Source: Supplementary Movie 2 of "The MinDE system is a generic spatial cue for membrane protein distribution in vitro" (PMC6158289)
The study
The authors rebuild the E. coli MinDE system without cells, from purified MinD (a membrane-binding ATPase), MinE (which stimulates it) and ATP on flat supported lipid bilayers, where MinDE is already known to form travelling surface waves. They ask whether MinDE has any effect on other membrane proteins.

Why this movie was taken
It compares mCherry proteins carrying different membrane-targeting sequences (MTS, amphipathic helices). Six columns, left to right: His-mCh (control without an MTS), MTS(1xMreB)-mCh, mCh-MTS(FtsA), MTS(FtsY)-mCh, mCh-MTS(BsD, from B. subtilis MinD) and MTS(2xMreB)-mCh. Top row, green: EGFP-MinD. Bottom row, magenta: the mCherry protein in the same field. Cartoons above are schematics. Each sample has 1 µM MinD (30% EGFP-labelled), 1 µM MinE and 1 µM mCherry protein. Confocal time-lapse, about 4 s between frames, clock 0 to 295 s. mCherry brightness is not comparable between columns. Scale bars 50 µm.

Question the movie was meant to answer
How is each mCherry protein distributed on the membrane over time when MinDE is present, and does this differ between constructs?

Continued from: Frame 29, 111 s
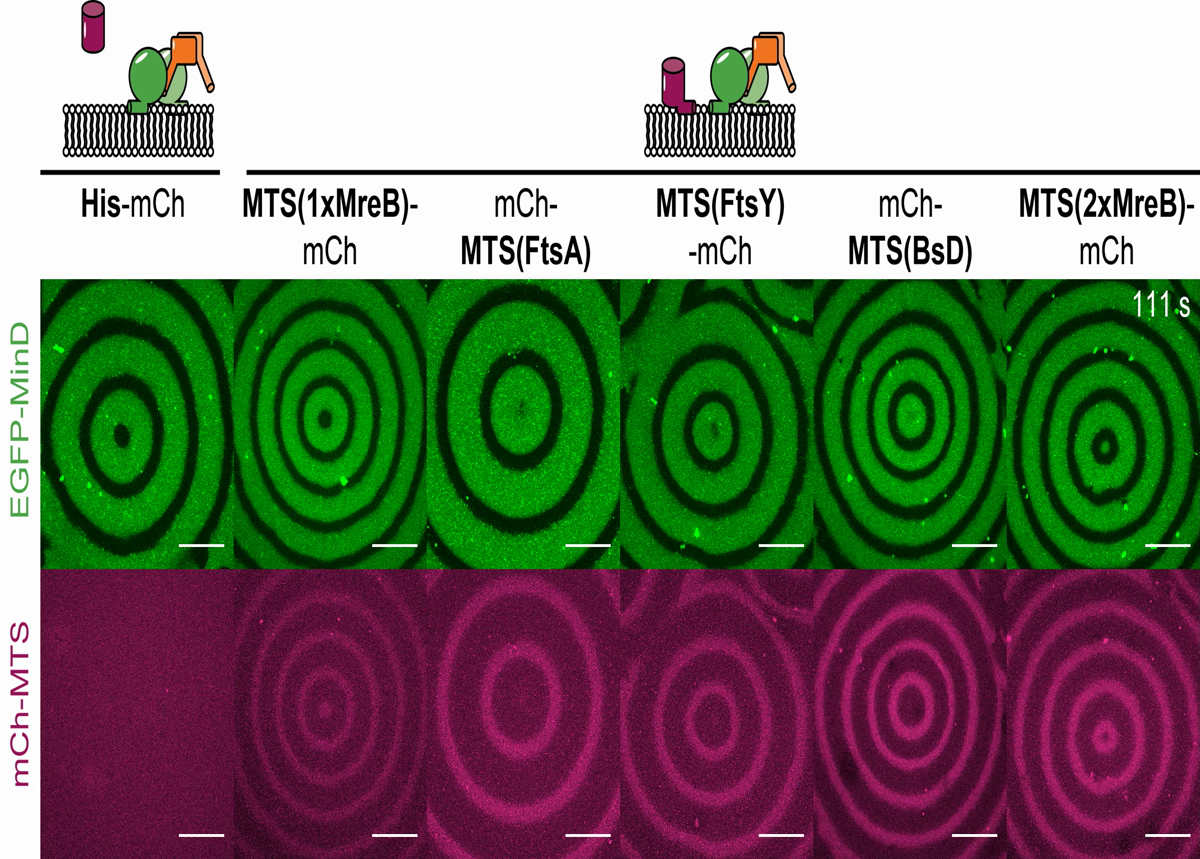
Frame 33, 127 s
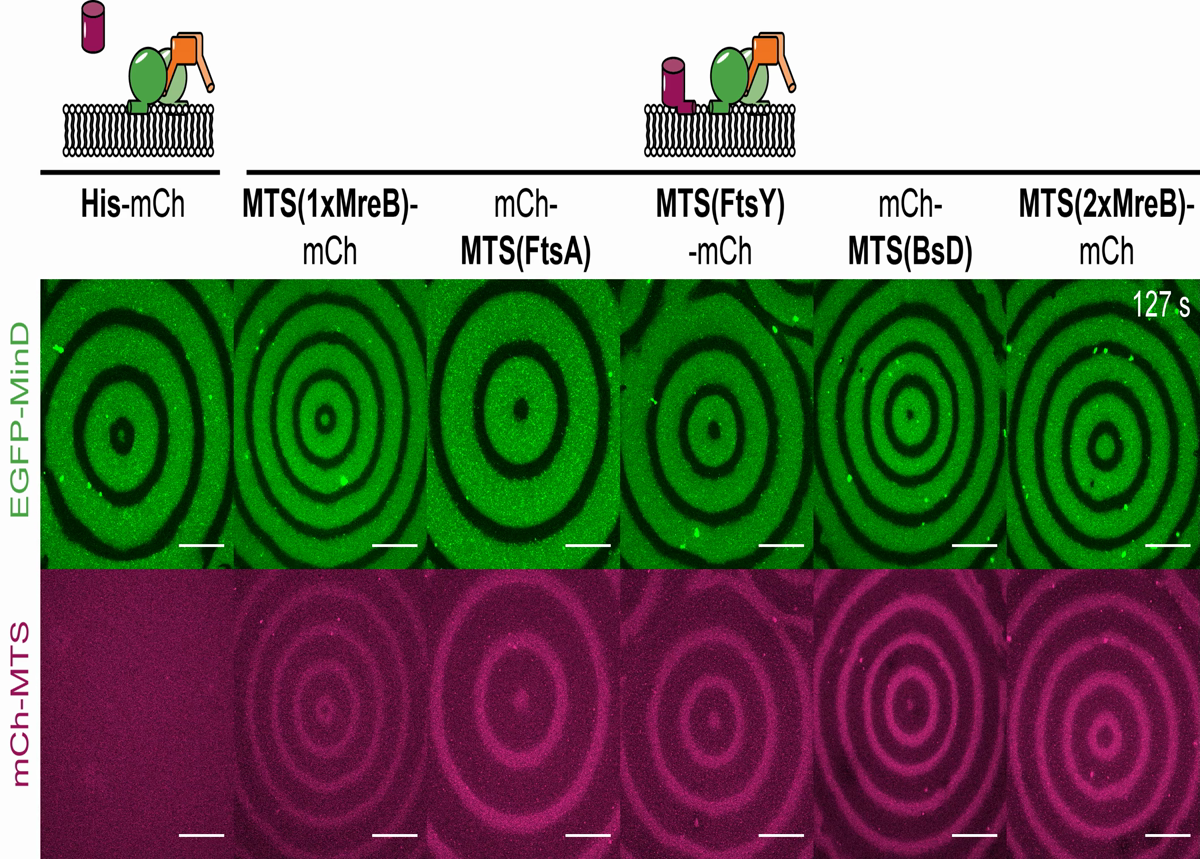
The FtsA and FtsY pacemakers complete their second release of MinD, and both mCherry proteins return to the vacated membrane. Distinct MinD gaps open by about 119 s, and the faint mCherry signal in each grows into a clear spot by 127 s. The FtsA spot is roughly 30 µm from its nearest mCherry ring. Even a lipid dye diffuses at only about 2 to 3 µm² per second on a supported bilayer (PMC4704007), too slowly to cross that distance in about 15 s, so this spot probably fills from solution or from residual protein nearby.

MinD rebinds in the 1xMreB gap from about 119 to 123 s, and the weak mCherry spot appears to hollow into a small ring, so even this single helix loses its place when MinD returns. MinD also refills the middle of the His gap, with His-mCh still uniform. The BsD core opens a small central gap by 123 to 127 s, with at most a faint mCherry dot in it.

Matching MinD steps now recur at about 87 s for 1xMreB and 2xMreB, 95 s for BsD, 100 s for His and 105 s for FtsA. The control falls within this range, so the timing shows no clear passenger effect.

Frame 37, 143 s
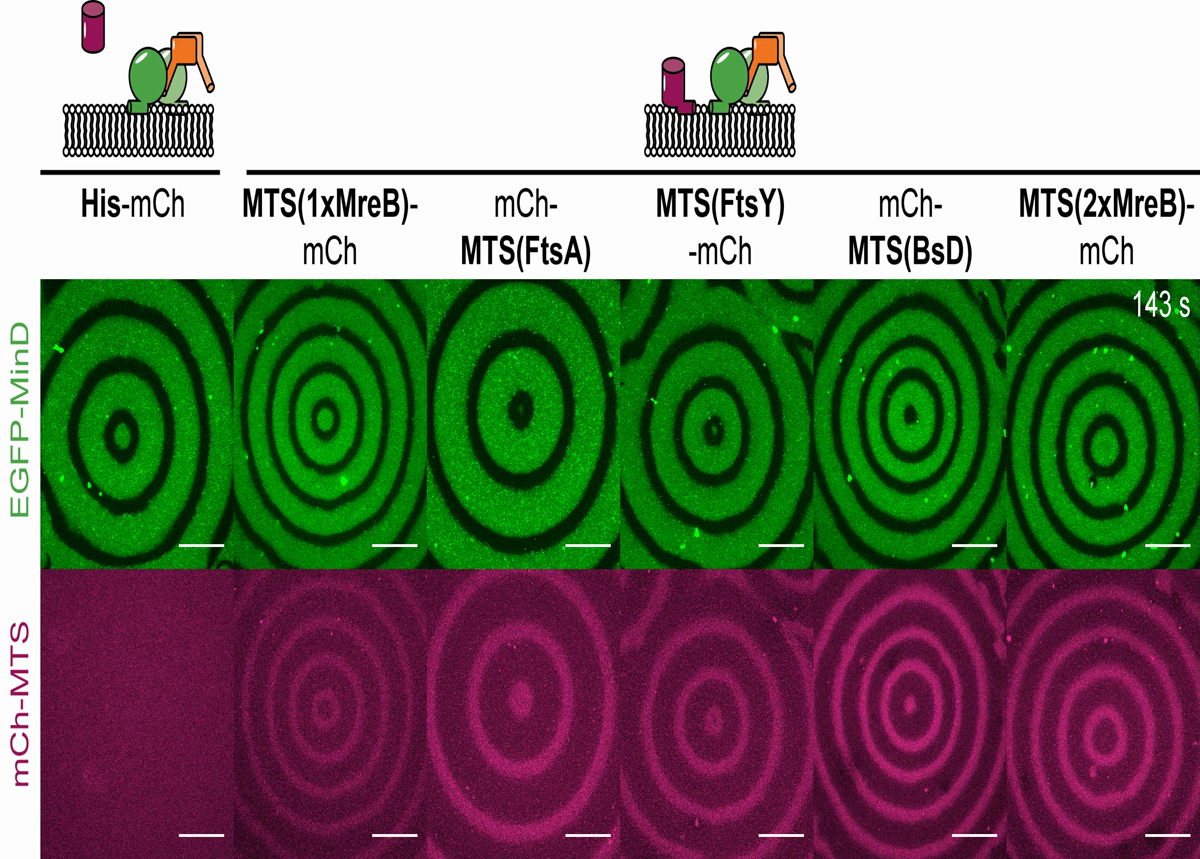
The BsD pacemaker completes its second release of MinD, and mCh-MTS(BsD) returns to the cleared membrane. The small central gap grows from 127 s and a bright compact mCherry spot forms in it, still separated from the nearest ring by MinD-rich membrane. All five helices have now gathered in a newly opened central gap.

FtsA continues the same phase: its gap widens from nearly 20 to nearly 30 µm, and the mCherry spot enlarges and brightens as membrane becomes available.

MinD begins to rebind in the FtsY gap at about 139 to 143 s, roughly 90 s after its previous return, and a faint speck appears in the FtsA gap by 143 s. The FtsA spot still looks solid. The FtsY spot has begun to dim in the middle, losing about a quarter of its contrast when MinD has regained little more than a third of its density. Sparse MinD thus already costs the membrane some mCherry protein, and the remainder may simply lag by a few seconds.

The His, 1xMreB and 2xMreB MinD cores expand. The mCherry rings widen in both MreB samples, while His-mCh stays uniform.

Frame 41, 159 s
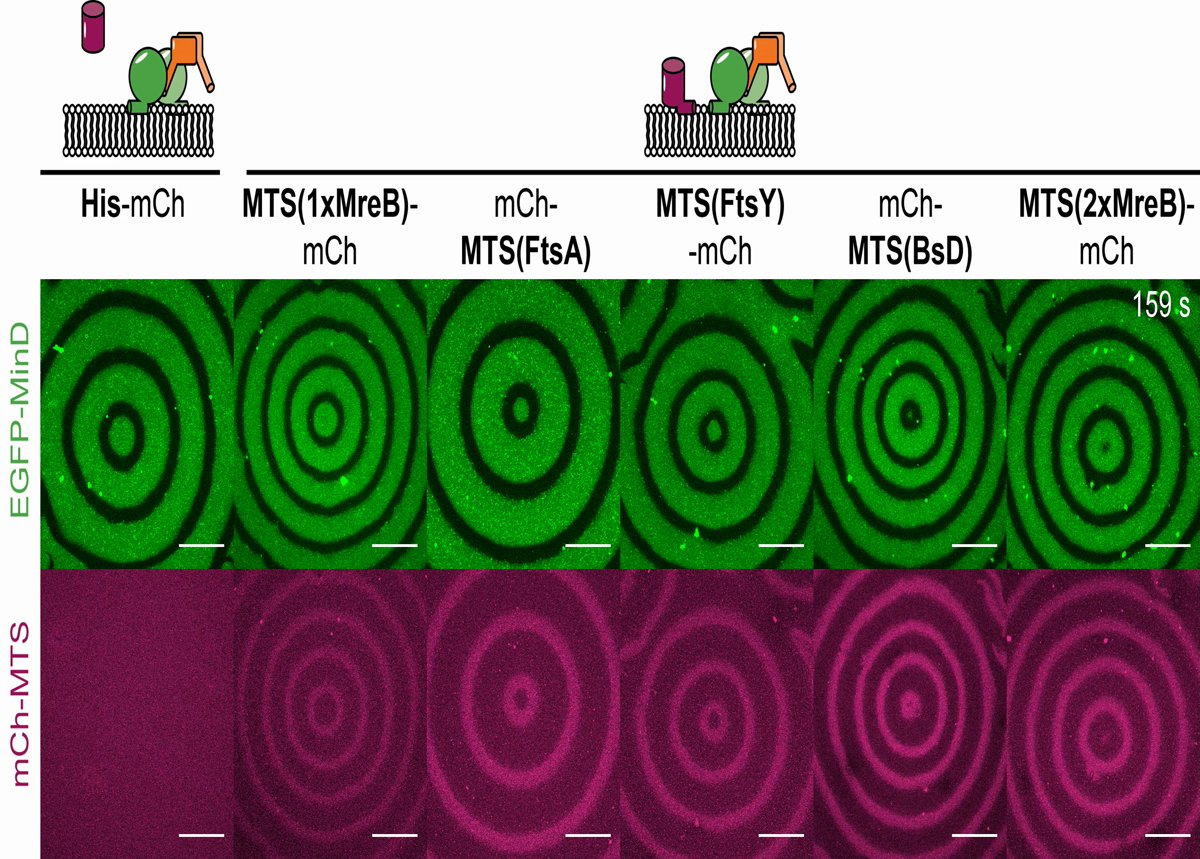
The FtsA and FtsY pacemakers launch their next waves, and both mCherry proteins lose the central membrane again. In the FtsA sample, MinD goes from a faint speck to a small core by 147 s and a distinct one by 151 s, about 105 s after its previous return. The mCherry spot dims in the middle at 147 s and is a ring by 151 s, about one frame behind MinD. FtsY, where sparse MinD was present at 143 s, now has a dense core and a hollowed mCherry spot. The brief persistence of mCherry over new MinD is explained by this short delay, so it does not require a threshold density of MinD.

The BsD gap widens and its mCherry patch enlarges and stays mostly solid, with a small amount of MinD returning and the middle starting to dim. In the 2xMreB sample, MinD starts its next release in the middle of its core by 155 to 159 s, about 87 s after the last, without definite mCherry gain yet. The His and 1xMreB cores keep expanding; His-mCh remains uniform. Detachment and short-range displacement are still not separated.

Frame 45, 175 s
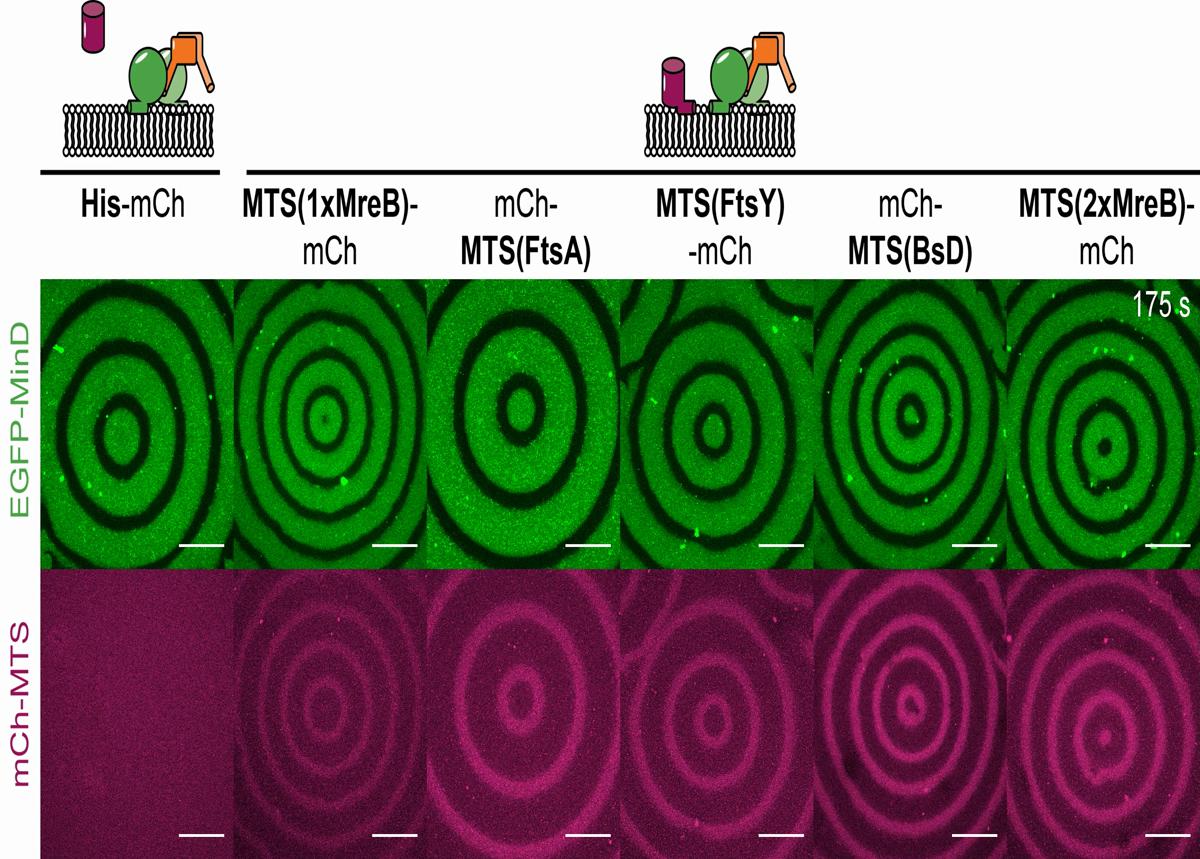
The BsD pacemaker launches its next wave, and mCh-MTS(BsD) is cleared from the centre a second time. MinD builds into a distinct, off-centre core by about 163 to 167 s, roughly 95 s after its previous return, and the solid mCherry patch hollows into an uneven ring. As in the last cycle, the core grows into the same fixed MinD-bright speck beside it, where mCherry is low, so a local spot on the membrane probably shapes the core and mCherry copies it.

The 2xMreB centre is in the opposite phase: its MinD gap widens, and mCherry gathers in a compact spot there for the third time. In the 1xMreB sample, MinD only begins to clear centrally by 175 s, about 85 s after its last release, with no definite mCherry gain yet.

The FtsA MinD core widens from about 17 to 30 µm and its depleted mCherry centre becomes much clearer. FtsY expands similarly. His-mCh stays uniform as its MinD core grows.

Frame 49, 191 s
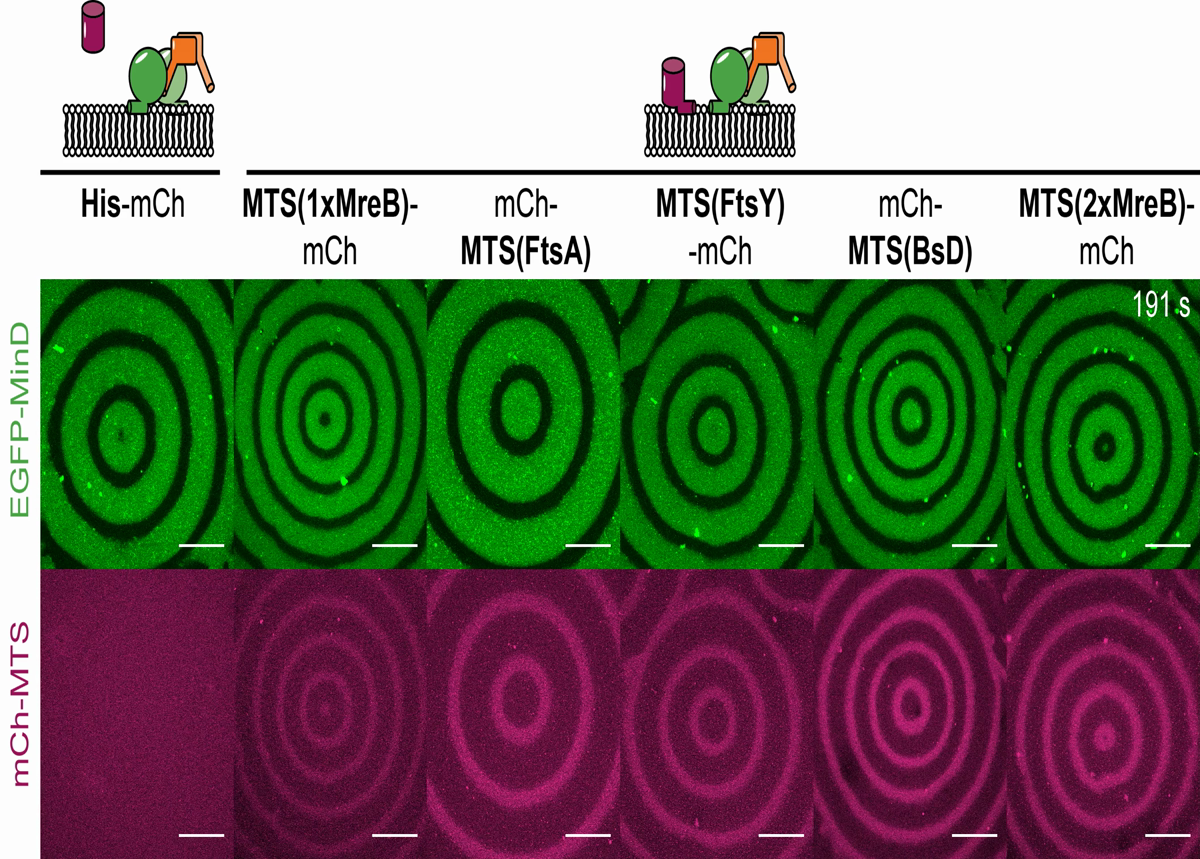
The 2xMreB pacemaker is completing another cycle. MinD's gap widens, the mCherry spot in it enlarges, and by 187 to 191 s a small MinD core is returning, about 86 s after the last return. The mCherry spot is only beginning to dim in the middle, as its loss trails MinD by a few seconds.

The 1xMreB gap opens into a distinct hole, with a faint mCherry spot returning inside it. In the His sample MinD starts a new release at about 187 to 191 s, roughly 100 s after the previous one, so the control keeps its own steady rhythm while His-mCh stays uniform.

The BsD core grows past the fixed speck beside it and becomes rounder, and its uneven mCherry patch becomes a more complete ring, which supports the idea that mCherry copies the MinD core's shape. The FtsA core widens from about 30 to nearly 45 µm and FtsY's also grows. Their mCherry rings move outward without obvious dimming, so the longer perimeter probably still gains protein by rebinding or from nearby membrane.

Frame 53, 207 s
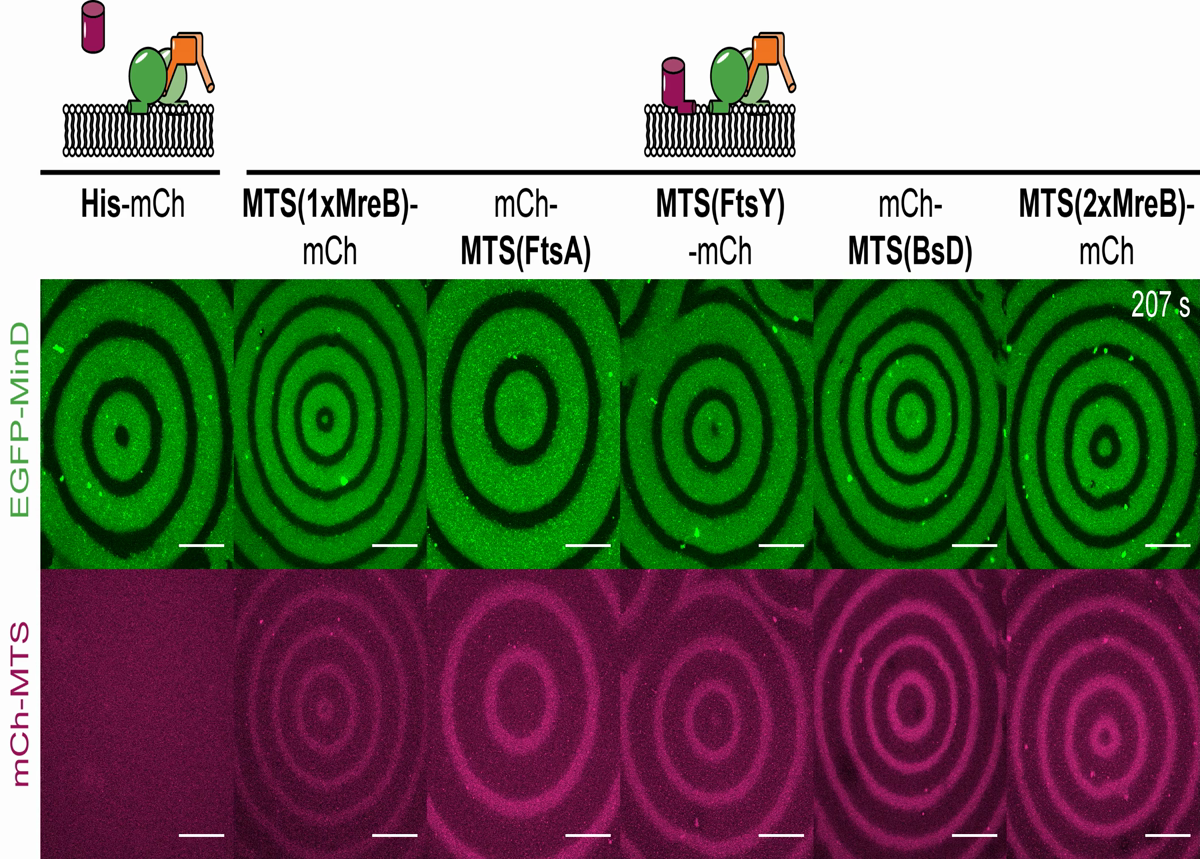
The 2xMreB pacemaker finishes launching its next wave. The MinD core that was just returning at 191 s becomes distinct, and the mCherry spot hollows into a ring around it. All three losses of 2xMreB protein from this membrane have followed MinD's return, which is strong evidence that the depletion is reversible and paced by MinD.

In the 1xMreB sample, MinD rebinds in the gap by about 203 to 207 s, about 85 s after its last return, and the faint mCherry spot seems to begin hollowing. The His gap widens to roughly 15 µm, a size at which other samples show clear mCherry, yet His-mCh stays uniform; its whole field dims by about a tenth at 207 s, but in a single frame and everywhere at once, so this is not MinD patterning.

FtsY enters its third release: MinD thins centrally from about 199 s and leaves a small gap by 207 s, without definite mCherry return. FtsA shows only a hint of thinning as its core reaches nearly 60 µm. The BsD core and mCherry ring keep expanding together.

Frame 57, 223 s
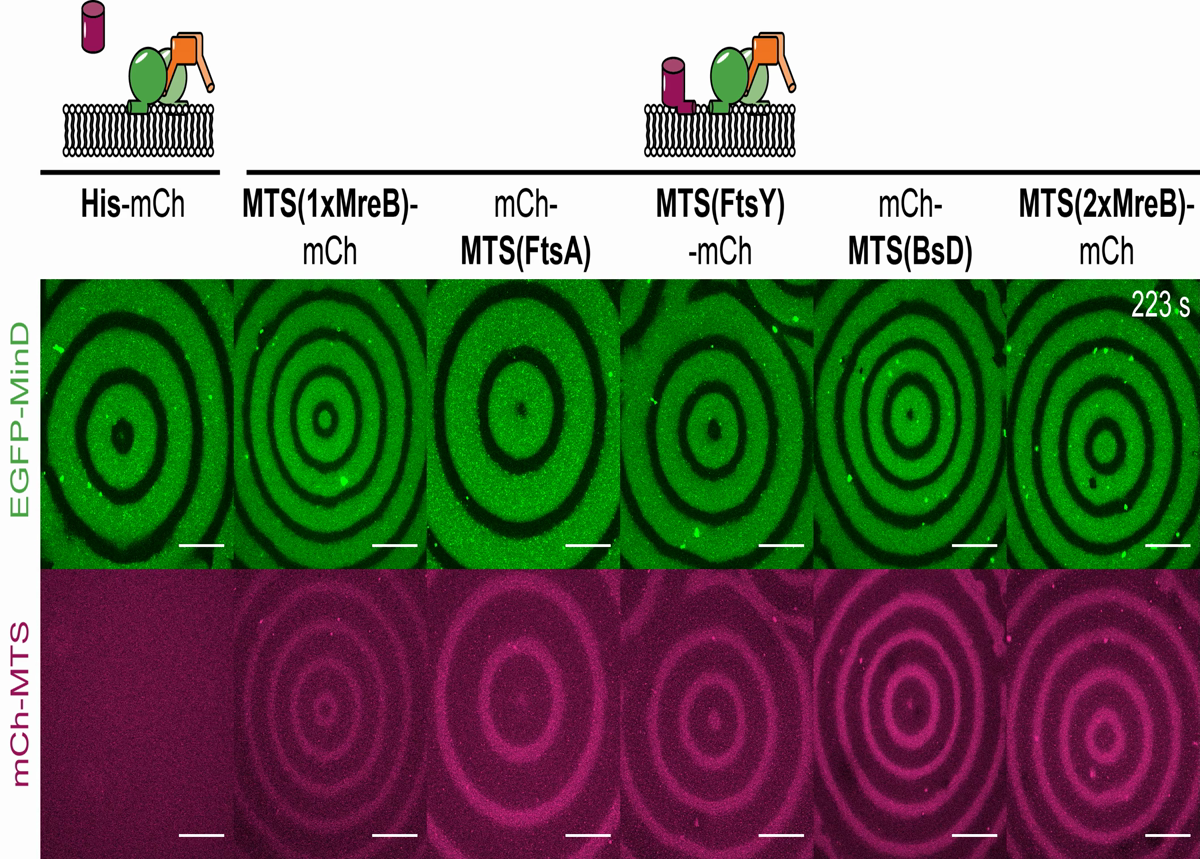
The FtsY, FtsA and BsD pacemakers are now releasing MinD together, and their helices begin to reoccupy the freed membrane. The FtsY gap widens steadily and its mCherry spot becomes distinct. FtsA MinD thins further and leaves a small gap by 219 to 223 s, about 105 s after its last release, with only a faint mCherry speck. BsD opens a small gap by 223 s, roughly 95 s after its last, with at most a dot of mCherry. The signal thus scales with how far each gap has opened.

The two MreB centres are in the binding phase: both MinD cores expand, and the mCherry rings widen around dim centres. In the His gap, MinD starts to return as a faint speck; His-mCh stays uniform.

In the 2xMreB sample, a small MinD-poor hole away from the pacemaker coincides with an mCherry dot. The same site opened a smaller hole with a dot in earlier cycles, each time beneath an otherwise MinD-rich band and ahead of the next trough. This probably reflects the same local exclusion at a fixed irregularity in the membrane, such as a defect or lipid deposit, and the hole is now larger than before.

